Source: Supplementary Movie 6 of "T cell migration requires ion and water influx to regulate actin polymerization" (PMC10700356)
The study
The authors take naive CD4+ T cells from mice, stimulate them with the chemokine CCL21, and test what the kinase WNK1, the ion co-transporter SLC12A2 and the water channel AQP3 do in cell migration, using mutants and inhibitors.

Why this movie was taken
It is part of the tests on actin dynamics. All cells express LifeAct-eGFP, which labels F-actin; the grey scale is inverted, so darker means more LifeAct-eGFP signal. Cells are under agarose containing CCL21, on PEG-coated glass, which prevents integrin-based adhesion. TIRF microscopy shows only the part of the cell close to the glass. Four panels, each labelled: vehicle control (top left), SLC12A2i (bumetanide, top right), AQP3i (DFP00173, bottom left) and WNKi (WNK463, 5 µM, bottom right). One frame every 1 s for about 1 min; clock in seconds at top left. Scale bar 5 µm.

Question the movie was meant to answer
How is F-actin distributed and how does it move in a CCL21-stimulated T cell, and does this differ between vehicle and each inhibitor?

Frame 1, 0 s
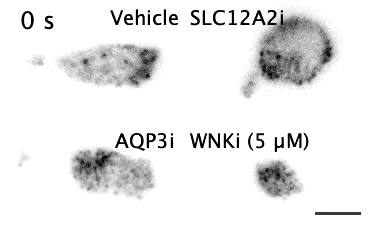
These are naive CD4+ T cells, squeezed between agarose and glass that their integrins cannot grip. CCL21 signals through CCR7 to polarise such cells: Rac- and Arp2/3-driven actin polymerisation builds the front, while myosin II contracts the rear. In other confined, non-adherent leukocytes, cortical actin flows rearward and friction with the surroundings turns that flow into forward movement. WNK1 acts through the kinases OXSR1 and STK39 to activate SLC12A2, which imports Na+, K+ and Cl-; water can follow by osmosis, in part through AQP3. The experiment asks whether this ion and water entry supports actin dynamics, perhaps by easing the membrane away from growing filaments at the front.

The vehicle cell is already polarised, with LifeAct-eGFP dense at its broad end, probably the leading edge, and sparse toward a tapered end. A detached patch beyond the taper is probably a uropod touching the glass. The SLC12A2i cell is rounder, with F-actin in a cortical rim and patches and a slender protrusion on one side. The AQP3i cell also concentrates F-actin toward one end, whereas the WNKi cell has a small, compact, speckled contact; TIRF reports this footprint, not cell volume. So inhibition has not abolished F-actin, but one frame cannot show flow or direction.

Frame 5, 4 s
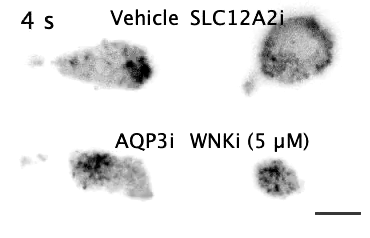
The vehicle cell is rapidly remodelling its actin. Within two seconds, the F-actin spread across its broad end condenses into a dense cap, and by 4 s part of the cap reaches back into the cell. Discrete F-actin spots in the body move toward the taper, one by over 1 µm in 4 s, as expected of a rearward-flowing cortex. The broad edge does not advance meanwhile, and even draws back slightly. Filament assembly, contraction or closer membrane contact could each strengthen the cap; poor grip on PEG would let flow slip without moving the cell.

The SLC12A2i cell rearranges F-actin around its rim: the lower patches fade while signal rises along the upper rim, so turnover continues without one fixed pole. The AQP3i cell keeps its dense zone, which shifts slightly inward as the sparse end narrows to a corner; small separate contacts beyond the dense end leave its front uncertain. The WNKi cell's speckles reshuffle within an almost unchanged footprint, without clear directed flow.

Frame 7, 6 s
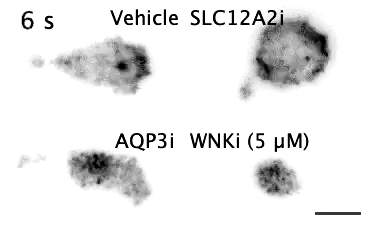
The vehicle cell's actin cap is separating into two parts, which strengthens the case for rearward flow. A thin F-actin band remains at the broad edge, while a compact focus detaches and travels about 1 µm toward the taper in 2 s. The edge barely moves, but the broad end spreads sideways into irregular lobes. New filaments probably keep feeding the edge while older network is carried back, so flow seems to slip over the PEG; a moving membrane contact or ruffle is an alternative.

The SLC12A2i cell gathers F-actin into arcs on opposite sides of its rim, one beside the slender protrusion, as its footprint shifts about 0.5 µm toward that side. Two opposed cortical zones suggest unresolved polarity, though compression may exaggerate their sharpness, and passive drift could explain the shift.

The AQP3i cell's dense zone stays nearly in place while its sparse end narrows and bends into a small tip. The WNKi cell still only reshuffles speckles.

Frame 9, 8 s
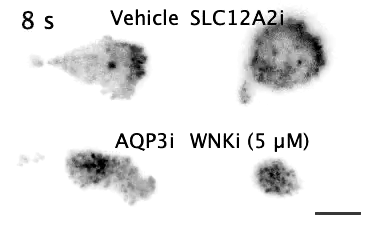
The vehicle cell repeats its front-to-rear actin cycle. The focus released earlier travels about another 1 µm toward the taper in 2 s, while the band at the broad edge thickens and darkens behind it. Renewed assembly at the front, feeding rearward flow, probably explains both. The whole footprint slips backward by about 0.4 µm, so the focus still gains on the cell, and this flow yields no advance on PEG.

The SLC12A2i cell now looks more polarised than I suggested: the F-actin arc beside its protrusion breaks into patches within about a second, leaving the opposite arc dominant. An internal spot moves about 1 µm away from that arc, roughly twice the cell's own shift, suggesting that some directed cortical flow persists under bumetanide.

The AQP3i cell spreads its sparse end into a small lobe with little F-actin, perhaps displaced by pressure or by closer membrane contact. The WNKi cell shows no directed change.

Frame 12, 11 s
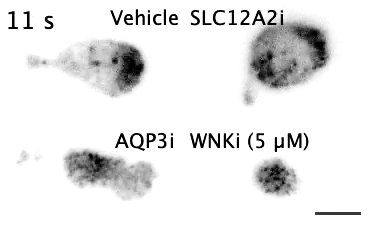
The vehicle cell keeps cycling actin from its broad end toward its rear. The earlier focus moves another 1.7 µm or so toward the taper and fades, suggesting that its filaments disassemble or leave the membrane contact. The frontal cap meanwhile deepens rearward, and by 11 s a new focus stands at its rear border. The edge retracts slightly and its lobes smooth into a round front, so flow still yields no advance. A thin neck now joins the rear patch to the body, supporting its identity as a uropod.

The SLC12A2i cell strengthens its polarity: it thickens the dominant arc, and that edge advances about 0.6 µm, while F-actin regathers beside the protrusion at the opposite end and the centre thins. The internal spot moves about 0.55 µm away from the arc although the cell as a whole shifts slightly the other way, so rearward cortical flow continues at roughly 0.2 µm/s, about a third of the vehicle rate.

The AQP3i cell rounds out its F-actin-poor lobe behind a narrowing waist, perhaps because pressure pushes out weakly supported membrane, though flattening onto the glass could look similar. The WNKi cell still only reshuffles speckles.

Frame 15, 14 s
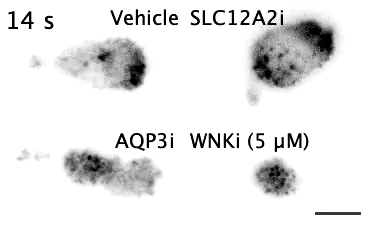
The vehicle cell still renews F-actin at its front as older material moves rearward. The cap pales and spreads through 12-13 s, then a narrow dense band forms along the edge by 14 s. The new focus travels about 1.4 µm toward the taper and the fading older one about 1.2 µm, 0.4-0.5 µm/s, as if both ride one flowing cortex. The edge advances only about 0.2 µm, so most flow still slips. The neck leaves TIRF range and the presumed uropod shifts slightly forward.

The SLC12A2i cell now extends toward its dominant arc, which compacts into a dense cap as that edge advances about 0.9 µm. The protrusion follows, so it may be a trailing uropod. The opposite patches persist and an internal spot moves about 0.4 µm away from the cap while the body shifts about 0.4 µm forward: polarised, with flow near 0.25 µm/s relative to the body, slower than in the vehicle cell.

The AQP3i cell's lobe extends roughly 0.5 µm and looks more speckled, perhaps as cortex assembles under bleb-like membrane. It may therefore be the front. The WNKi cell only reshuffles speckles.

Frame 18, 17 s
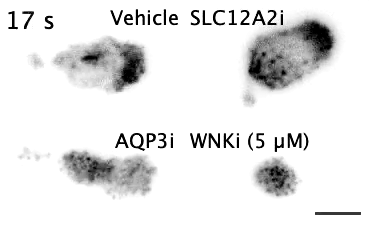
The vehicle cell completes another frontal actin cycle. Its cap thickens until about 16 s, then peels about 0.5 µm back from a nearly stationary edge, leaving a paler rim, while its flank sweeps rearward by over 1 µm. The older focus travels about 1.3 µm toward the taper and stretches along the cell axis, as a sheared, flowing cortex would. Steady flow near 0.4 µm/s without advance again indicates slippage.

The SLC12A2i cell elongates and keeps its compact cap, but that edge stops advancing. The opposite end and presumed uropod shift backward by about 0.5 µm, while an internal spot moves roughly 1.1 µm away from the cap. About 0.3 µm of that is cell displacement, so flow within the cell stays near 0.25 µm/s.

The AQP3i cell retracts its F-actin-poor lobe by about 0.6 µm, weakening my suggestion of a stable front. F-actin gathers toward the waist, perhaps through cortical contraction. The WNKi cell still only reshuffles speckles.

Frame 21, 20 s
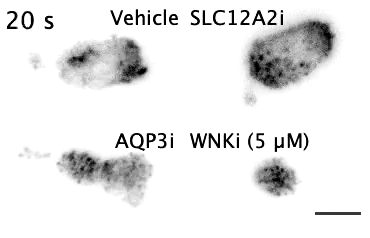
The vehicle cell narrows its protrusive activity to one corner of the front. The cap pales over most of its width, but a dense F-actin tip forms at one corner and pushes out about 0.5 µm as the neighbouring edge draws back by a similar amount. This suggests local competition for polymerisation, although closer membrane contact could contribute. The older focus still flows about 1.5 µm rearward, while the tapered end retracts slightly and rounds up, probably through rear contraction.

The SLC12A2i cell thins its cap to a narrow rim without advancing, while speckles spread more widely through the opposite end; assembly at the cap may have slowed.

The AQP3i cell pushes out a pale, faintly rimmed bulge roughly 1 µm long from its lobe within about 2 s. This resembles a bleb more closely than the earlier lobe did, suggesting that pressure can still drive membrane outward. A separate F-actin band forms at the waist, consistent with contraction there. The WNKi cell only reshuffles speckles.

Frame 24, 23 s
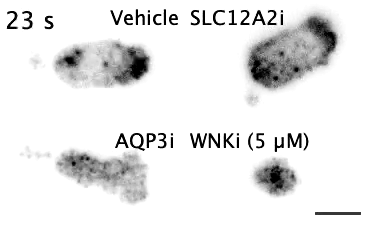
The vehicle cell consolidates its front. F-actin at the single corner spreads across the leading end and becomes a thick, rounded cap, with the formerly recessed edge advancing about 0.6 µm. The local advantage I described was therefore transient. A small spot behind the cap flows about 1.7 µm rearward, while the older focus covers only about 0.9 µm and compacts near the rear. The flowing network probably slows and gathers there through contraction, although the rear edge also slips back slightly.

The SLC12A2i cell rebuilds its narrow cap into a thick band as that end pushes out roughly 0.5 µm, so any slowing of assembly was brief. Internal spots move 0.4-0.8 µm away from it, suggesting slower rearward flow.

The AQP3i cell fills its pale bulge with speckled F-actin while the bulge broadens without advancing, as if cortex were rebuilding under a bleb. Its waist relaxes as the F-actin band there disperses. The WNKi cell gathers speckles into a stationary central focus, still without directed flow.

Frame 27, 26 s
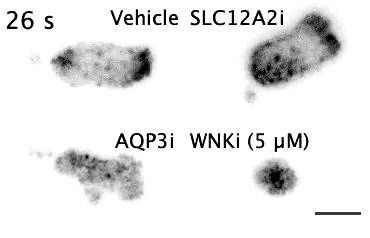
The vehicle cell sharpens its front while stretching at both ends. Its thick F-actin cap becomes a narrower, dense band along a flattened edge that advances about 0.3 µm, as older network behind it disperses and filaments probably keep assembling at the membrane. The rear focus moves about 0.7 µm backward and pales, while the rear draws out to a point by about 0.3 µm, suggesting filament disassembly or loss of TIRF contact there.

The SLC12A2i cell's cap splits into two dense zones as its edge advances about 0.4 µm and its flank indents behind the cap. Spots multiply in the opposite end, and one moves about 0.6 µm away from the cap, so slower rearward flow continues.

The AQP3i cell gains a pale, F-actin-poor patch beside its body within about a second, perhaps a bleb touching the glass. Its broad lobe meanwhile retracts about 0.4 µm and F-actin strengthens near the waist; contraction could be redirecting pressure sideways. The WNKi cell keeps its central focus without directed flow.

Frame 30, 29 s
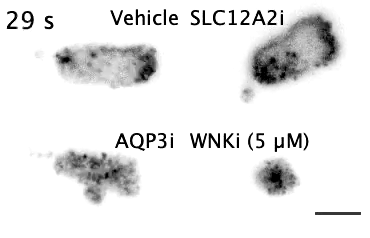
The vehicle cell now makes net forward progress. Its front and rear edges both advance about 0.5-0.6 µm and the presumed uropod follows, so some actin flow is now coupled to movement, though drift remains possible over 3 s. The cap first condenses to one corner, then rebuilds across the front by 29 s as F-actin extends along one flank. The rear focus darkens and compacts almost in place, sliding backward only relative to the moving cell, perhaps held in a contracting rear.

The SLC12A2i cell merges its two cap zones into a continuous rim without advancing, so the split was transient. Its middle stays F-actin-poor while actin condenses at the opposite end, and its presumed uropod shifts about 0.4 µm backward.

The AQP3i cell's side patch joins the body and gains F-actin while keeping its size, supporting a bleb rebuilding its cortex. Its broad lobe retracts about 0.4 µm further as a row of F-actin spots forms near the base of both bulges, perhaps a contractile cortex. The WNKi cell keeps its central focus, without directed flow.

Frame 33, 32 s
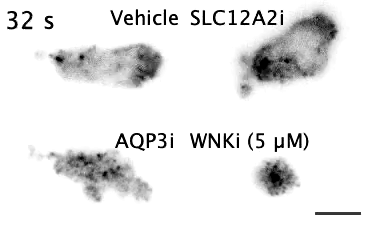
The vehicle cell stretches instead of continuing as a unit: its front advances about 0.5 µm while its rear draws out by a similar amount toward the presumed uropod. The rear advance in my last note was therefore not sustained. Its cap condenses at one corner at 30 s, then spreads and pales, while a body spot flows about 1.3 µm rearward, again near 0.4 µm/s.

The SLC12A2i cell shifts frontal activity to one corner. F-actin fades along the rest of the cap within about a second and that edge retracts roughly 1 µm as the corner pushes out slightly, so assembly is probably relocating. An internal spot moves about 0.9 µm away from the cap, and rear actin compacts. A pale extension links the rear to the presumed uropod, supporting that identity.

The AQP3i cell reveals its polarity: the beaded contacts beyond its F-actin-dense end join the body as a thin tail by 32 s, as a uropod or trailing strand would, so the dense end is probably the rear and the pale end the front. There it pushes a narrow, F-actin-poor lobe out by about 1.3 µm as the neighbouring edge retracts and its side bulge narrows. Pressure may be shifting between weakly supported cortical sites. The WNKi cell keeps its central focus, without directed flow.

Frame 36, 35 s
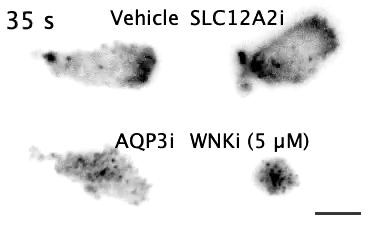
The vehicle cell slips backward although its actin cycle speeds up. The pale cap condenses into a dense band by 34 s, yet the front retracts about 0.5 µm and the rear extends by somewhat more. A newly distinct mid-body spot moves rearward at roughly 0.6 µm/s, a third or more of it from whole-cell slip, so flow within the cell stays near 0.4 µm/s. Poor grip on PEG or passive drift could explain the lost ground.

The SLC12A2i cell spreads its corner cap back along the leading end into a broad rim, so the corner's dominance was brief. An internal spot flows about 1.1 µm rearward, approaching the vehicle's internal rate. A dense F-actin patch appears within a second in the extension behind the rear and persists, perhaps contractile cortex or closer contact.

The AQP3i cell pushes out a faintly rimmed bleb beside its narrow lobe at 33 s, then fills it with sparse speckles as the side bulge shrinks, consistent with pressure shifting between sites. Speckles in its front half also creep toward the tailed rear at roughly 0.1 µm/s, so a slow rearward flow exists. The WNKi cell's central focus loosens slightly, without directed flow.

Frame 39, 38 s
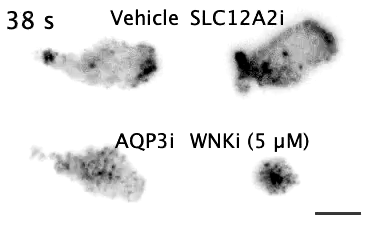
The vehicle cell keeps its actin flowing while its front stands still. F-actin at the cap thins at 36 s, then regathers at one corner by 37 s, probably renewed assembly. The mid-body spot travels about 1 µm rearward, 0.3-0.4 µm/s, with little whole-cell slip. The taper narrows into a stalk ending in a nearly stationary rear focus, as a contracting uropod might.

The SLC12A2i cell now carries F-actin into its rear extension. Two internal spots flow away from the cap at about 0.3-0.45 µm/s, slightly inflated by cell slip, while the rear clusters move up to about 1 µm and merge with the patch there. That favours cortical delivery over contact alone. The cap meanwhile condenses into a narrow band without advancing, so bumetanide leaves flow near vehicle speed here.

The AQP3i cell loses its side bulge and retracts its broad lobe by about 0.7 µm as F-actin gathers mid-body, consistent with bleb retraction by rebuilt cortex. The WNKi cell's focus recompacts, so its loosening was brief; directed flow remains absent.

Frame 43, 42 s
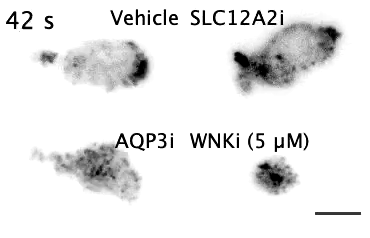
The vehicle cell slips backward, then rebuilds its front. The edge retracts about 0.9 µm, mostly by 40 s, then nearly stalls as F-actin thickens into a dense crescent, perhaps because renewed assembly counters the retraction. The mid-body spot moves rearward at 0.4-0.5 µm/s, and still at about 0.4 µm/s while the edge is almost still, so this is cortical flow rather than slip alone. The spot spreads and fades near the rear, and the stalk leaves TIRF range while the rear focus stays put and pales.

The SLC12A2i cell again shifts its frontal F-actin to one corner: the band breaks into patches, then one forms a pointed, dense tip. An internal spot moves only about 0.7 µm rearward, roughly 0.2 µm/s, so the near-vehicle flow I noted was not sustained. Its rear patch compacts as nearby actin thins, perhaps through contraction.

The AQP3i cell retracts its lobe by about 0.5 µm, leaving a narrow tip, while mid-body F-actin stays dense and its main focus creeps rearward by only about 0.3 µm. The WNKi cell gains a second, peripheral focus, through local assembly or closer contact, without directed flow.

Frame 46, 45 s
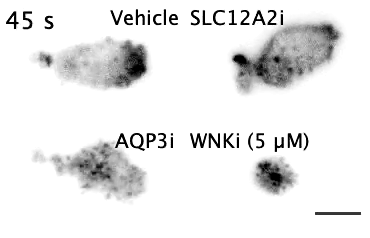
The vehicle cell builds a thicker frontal actin network while still slipping backward. Its crescent spreads across the front by 44 s, and its inner border moves almost 1 µm rearward as the edge retracts only about 0.3 µm, so filaments probably assemble at the membrane faster than old network clears. The body's rear extends about 0.9 µm toward the presumed uropod, which compacts nearly in place. The faint rear spot moves rearward along with this rear end, so it is not independent evidence of flow.

The SLC12A2i cell loses its dense corner tip, with F-actin paling into a thin rim and almost no advance. An internal spot moves only about 0.4 µm rearward, so flow stays slow. Actin disperses at the base of the rear extension as the junction narrows, perhaps through constriction.

The AQP3i cell reverses its lobe retraction: the pale lobe swells about 0.5 µm, mostly between 43 and 44 s, then gains speckles as mid-body F-actin thins, again bleb-like. Speckles in its front half drift rearward at roughly 0.1-0.2 µm/s even as the lobe edge moves outward, so this is internal flow rather than whole-cell slip. The WNKi cell's peripheral focus breaks into speckles, without directed flow.

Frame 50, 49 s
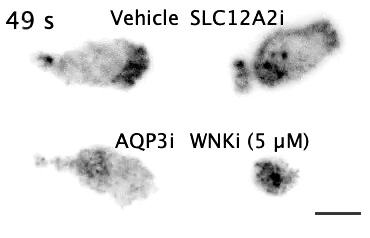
The SLC12A2i cell speeds up its rearward cortical flow, so its slower flow was temporary. Two spots move about 1.2-1.3 µm toward the rear, 0.3-0.4 µm/s, while the body's outline stays almost still; another pair emerges in the F-actin-poor middle by 48 s and also moves rearward. That approaches the slower vehicle rates. The dense front corner fragments, then spreads into a broader, paler band with little advance. Behind the body, the connection fades and the extension's F-actin patch shrinks, through disassembly or loss of glass contact.

The vehicle cell's cap partly disperses rearward at 46 s, then recondenses and thickens obliquely along one flank. Its front gains only about 0.1 µm, while its rear narrows and reconnects to the stationary uropod, perhaps by contraction.

The AQP3i cell moves forward: its whole outline shifts about 0.6 µm toward the pale lobe, which pushes out about 0.5 µm in the first second, while mid-body F-actin gathers toward the rear. Pressure-driven expansion is plausible. Its LifeAct signal at the glass falls by nearly a fifth without footprint shrinkage, so cortical F-actin may be thinning, though lift-off or bleaching could contribute. The WNKi cell keeps its fixed focus, without directed flow.

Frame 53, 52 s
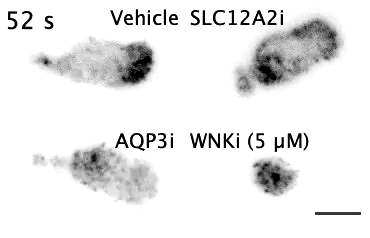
The vehicle cell converts part of its frontal actin assembly into protrusion. Its oblique cap rounds into a dense front that advances about 0.5 µm, with the inner border following on one side, so polymerisation may briefly outpace rearward loss. The presumed uropod instead shifts back about 0.4 µm and pales, so the cell stretches rather than translocates.

The SLC12A2i cell keeps its cortical flow: the paired spots travel about 0.8 µm rearward, just under 0.3 µm/s, fading toward the rear cluster while the body's rear edge barely moves. Its narrow front widens into a rounded lobe with a thickened F-actin rim. The rear extension's dense patch fades, leaving a small ring-like contact, through disassembly or lift-off.

The AQP3i cell redirects its pale lobe, expanding one side by nearly 1 µm as an opposite projection retracts, while its F-actin zone spreads rearward and gains a focus by 52 s. Shifting pressure against weak cortex remains plausible. The WNKi cell's fixed focus shows no directed flow.

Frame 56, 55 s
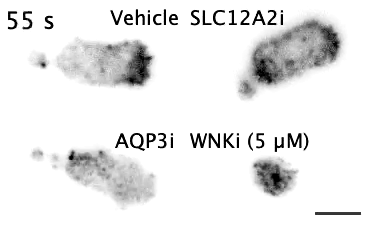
The vehicle cell's protrusion stalls again. The front holds until 53 s, then retracts about 0.3 µm as the thick cap thins into a ragged band. F-actin trails back along both flanks by 54 s, suggesting that rearward loss now matches or exceeds assembly. The tapered rear rounds up and loses TIRF contact with the nearly stationary uropod, perhaps through cortical contraction or neck lift-off.

The SLC12A2i cell redistributes its frontal F-actin into a dense cap at one side of the leading end, without clear advance. An internal spot continues about 0.7 µm rearward with no whole-cell slip, so flow persists near 0.2 µm/s and probably feeds the rear cluster, which moves to the body's rear edge.

The AQP3i cell's mid-body focus breaks up while a separate focus appears at the rear corner by 53 s and intensifies. The roughly 2 µm jump in 1 s far exceeds flow seen here, favouring local assembly, contraction or closer contact over transport. Speckles elsewhere move rearward at about 0.3 µm/s, a third of it whole-cell slip, its fastest flow so far, and the tail's link to the body leaves TIRF range. The F-actin-poor lobe shifts sideways without advancing. The WNKi cell still shows no directed flow.

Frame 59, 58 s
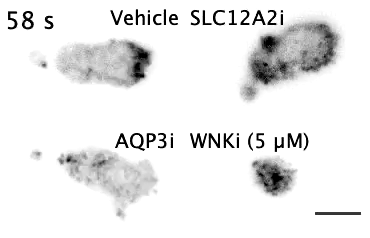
The SLC12A2i cell shifts its F-actin from the front to a new site on its rear flank. A small spot there at 56 s grows into a dense focus nearly 2 µm across by 58 s while barely moving, and the flank indents just ahead of it. Local assembly or contractile gathering fits better than delivery by flow, though closer contact with the glass could add signal. Its frontal cap pales into a rim. Internal spots move about 0.8 µm rearward with almost no whole-cell slip, so cortical flow persists at roughly 0.25 µm/s.

The vehicle cell's cap thins and breaks into dense clumps as a corner loses F-actin, without net advance, so assembly and rearward loss remain roughly balanced. A body spot flows about 1.3 µm rearward, near 0.45 µm/s, so flow continues while the cap fragments.

The AQP3i cell extends a narrow projection about 1.2 µm from its lobe, with F-actin at its tip, unlike its broad bleb-like bulges; it begins as a faint separate contact at 56 s. Its rear draws out about 0.9 µm as F-actin disperses mid-body and the overall LifeAct signal dims further. The WNKi cell keeps its fixed focus, without directed flow.

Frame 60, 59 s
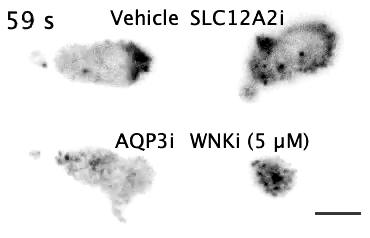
The vehicle cell rebuilds its front within a second: the cap's clumps merge into a dense wedge, while the leading edge stays almost still. The clumping at 58 s was therefore a brief gap, and assembly probably again balances rearward loss. A body spot moves about 0.5 µm rearward, little of it whole-cell slip, in line with the earlier flow.

The SLC12A2i cell spreads its rear-flank focus to the cell edge and about 0.4 µm rearward, as a contracting or flowing cortex might. Its rear cluster breaks into spots. A faint spot in the F-actin-poor middle brightens more than twofold while continuing rearward by about 0.3 µm, through local assembly or closer contact. The front retracts slightly.

The AQP3i cell lengthens its narrow projection by about 0.5 µm while the tip F-actin disperses, so tip polymerisation is less certain as its driver. Mid-body F-actin shifts about 0.6 µm rearward, roughly half of it whole-cell slip.

The WNKi cell keeps its fixed focus, still without directed flow, the clearest contrast with the vehicle cell, though only one cell per condition is shown.

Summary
CCL21-stimulated T cells polymerise actin at the front and carry the network rearward; friction with the surroundings can turn this flow into movement. WNK1-driven ion and water entry is being tested as support for this process. The vehicle cell rebuilt its frontal F-actin cap repeatedly (near 4, 11, 17, 23, 34, 45 and 51 s), while spots flowed rearward at about 0.4-0.55 µm/s. Its front advanced about 2 µm (18-32 s) but slipped back before and after, leaving no net gain on PEG. The SLC12A2i cell began rounder, built a cap that was densest at 14-18 s and nearly gone by 47 s, and elongated. It kept rearward flow at a variable 0.2-0.4 µm/s, with F-actin also gathering at its rear. The AQP3i cell held F-actin mainly in its body and tailed rear while pale, bleb-like lobes swelled and retracted at the other end from 8 s onward. Its flow was slow, about 0.1 µm/s, faster only after 50 s. The WNKi cell stayed compact, reshuffling speckles around a fixed central focus from 23 s, without directed flow.

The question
The movie answers this partly. In the vehicle cell, F-actin concentrates at the front and moves rearward (4-23 s, and again 29-42 and 55-59 s). The inhibitor-treated cells differ from it and from each other. WNKi shows the strongest contrast: no polarised cap, and average speckle movement indistinguishable from zero throughout. This fits reports that WNK1-deficient T cells polarise and polymerise actin less in response to CCL21, with weaker defects when SLC12A2 is lost (PMC13760500). The SLC12A2i cell has a weaker, intermittent cap plus rear F-actin, with flow often about half the vehicle rate (8-17 s, 38-45 s) and only at times close to it (32-35 s, 45-49 s). The AQP3i cell lacks a stable frontal cap (29, 45 and 59 s), yet its speckles creep from the pale front toward the rear, most clearly at 42-45 s, when the lobe edge moves the opposite way. One cell per condition cannot establish a drug effect, and the movie does not show water or ion entry.

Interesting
The AQP3i cell's pale lobes swell within about a second, then gain speckles (20-23 s, 25-29 s, 43-45 s), as blebs do when pressure lifts membrane and cortex regrows (PMC3989058). Pressure may still push out membrane despite AQP3 inhibition while cortical flow is slow. Its mean LifeAct signal also fell by about 40% from 30 to 58 s, unlike the other cells, through F-actin loss, lift-off or bleaching. Moderately sure of the blebs; membrane and myosin II reporters, with blebbistatin, would test this across many cells.

The SLC12A2i cell builds dense F-actin in its rear extension (33-45 s) and on its rear flank (56-59 s). These sites could be contractile cortex or competing polarity. Low confidence, because closer glass contact also raises TIRF signal; myosin imaging and a membrane marker, or interference reflection, would separate them.

The vehicle cap rebuilds irregularly, every 5-11 s, while flow continues. Actin assembly may be pulsatile, perhaps through feedback between Rac, Arp2/3 and membrane tension, but no fixed period emerges. Low confidence, from one minute of one cell; longer recordings with Arp2/3 or Rac reporters, CK-666 and tension changes could test it.

